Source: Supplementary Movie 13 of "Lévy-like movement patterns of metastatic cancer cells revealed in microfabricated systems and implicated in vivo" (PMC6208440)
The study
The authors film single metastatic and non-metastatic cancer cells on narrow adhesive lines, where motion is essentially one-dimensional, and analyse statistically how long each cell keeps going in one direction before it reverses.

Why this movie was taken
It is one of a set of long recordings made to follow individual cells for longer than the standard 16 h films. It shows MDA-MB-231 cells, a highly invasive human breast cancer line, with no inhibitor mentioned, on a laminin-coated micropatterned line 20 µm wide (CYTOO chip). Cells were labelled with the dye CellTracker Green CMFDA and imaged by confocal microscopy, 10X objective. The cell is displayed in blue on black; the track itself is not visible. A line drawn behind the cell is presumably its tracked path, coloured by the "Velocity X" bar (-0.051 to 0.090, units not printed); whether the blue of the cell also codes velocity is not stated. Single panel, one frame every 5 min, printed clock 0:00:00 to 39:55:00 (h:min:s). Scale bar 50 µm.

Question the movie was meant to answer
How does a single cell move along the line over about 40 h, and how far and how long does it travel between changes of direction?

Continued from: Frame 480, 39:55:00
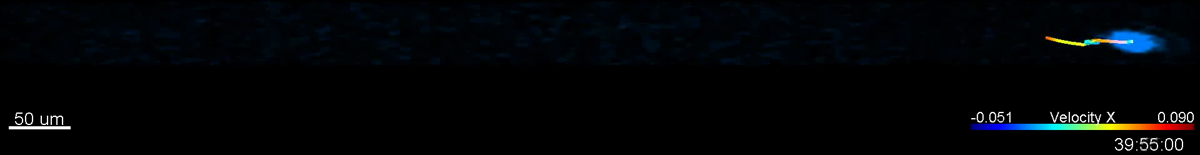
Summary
A single MDA-MB-231 cell moves when one end protrudes and grips laminin while the other contracts and detaches. It reverses when control switches ends. Adhesions, actin and myosin are invisible here, so the molecular account rests on other work. The cell first shuttled within about its own length until about 5:30. One front then carried it about 600 µm until 20:15, mostly gliding, with some stretch-and-release cycles. It stalled at its limit, probably the laminin's end. Two attempted reversals failed by 21:50, and the next succeeded by 22:55 after a contest between the ends. That run covered about 235 µm before turning back near 25:40. A return of 110-120 µm ended near 27:10, and slower travel with back-steps followed. From 30:10 one front carried the cell about 650 µm to the end, in steps and sprints separated by stalls. CMFDA fringes repeatedly preceded the body, consistent with thin lamellipodia leading. Held rears usually released abruptly, probably under tension and contraction. Yet cells in this study's blebbistatin movie glide steadily without visible stretching, so myosin II contraction may not be essential for release and may instead help adhesions hold, as proposed in other work (PMC11062138).

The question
The movie answers this partly. The cell moves intermittently, mostly in long one-way runs: about 600 µm in just under 15 h (14:20 lies within it), about 235 µm in roughly 4 h after 21:50, then a return of 110-120 µm in about 1.5 h. The final direction lasts from about 27:10 to 39:55, nearly 13 h and about 770 µm net if brief back-steps are ignored, or about 650 µm in just under 10 h from 30:10 (32:30 and 39:55 lie within it, with a 10 µm back-slip at 31:50). Run length thus depends on what counts as reversal. The first run probably met a barrier and the last is cut off, so both are minimum estimates. One cell cannot give a persistence distribution.

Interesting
1. The cell became burstier more than steadily faster. Mean net speed rose from about 41 µm/h in the first run to 67 µm/h after 30:10, while the largest 5 min steps rose from about 10 to nearly 30 µm and abrupt rear releases became about four times as frequent. MDA-MB-231 cells on fibronectin lanes switch spontaneously between a steady moving state and one with an oscillating rear (PMC11062138), which would fit. Footprints left by epithelial cells raise speed and favour turns at the edge of visited ground (PMC8257581). Here the cell turned inside visited ground and sprinted past its starting region after 36:30, so they are unlikely to be the whole cause. Paxillin imaging with a cell-cycle reporter in many cells would test what changed.

2. Stalled rears often spread backward, yet usually lost to the existing front (35:45, 38:00, 39:10). In other work on these cells, rear protrusions barely affect the front, but long-lasting ones make reversal more likely (PMC11062138). I am moderately confident that polarity survives through such competition; a Rac biosensor plus local optogenetic Rac activation at the rear could show what a rival needs to win.

3. Reversal at the probable line end took over 2 h, with two failed attempts, whereas the reversals near 25:40 and 27:10 on open laminin took well under an hour. In the blebbistatin movie a cell reaching a visible line end turns within about half an hour. Myosin contraction might therefore stabilise the old front or block the new one at a barrier. I have low confidence, with one event each and an invisible edge here; imaged line ends with and without blebbistatin would test it.

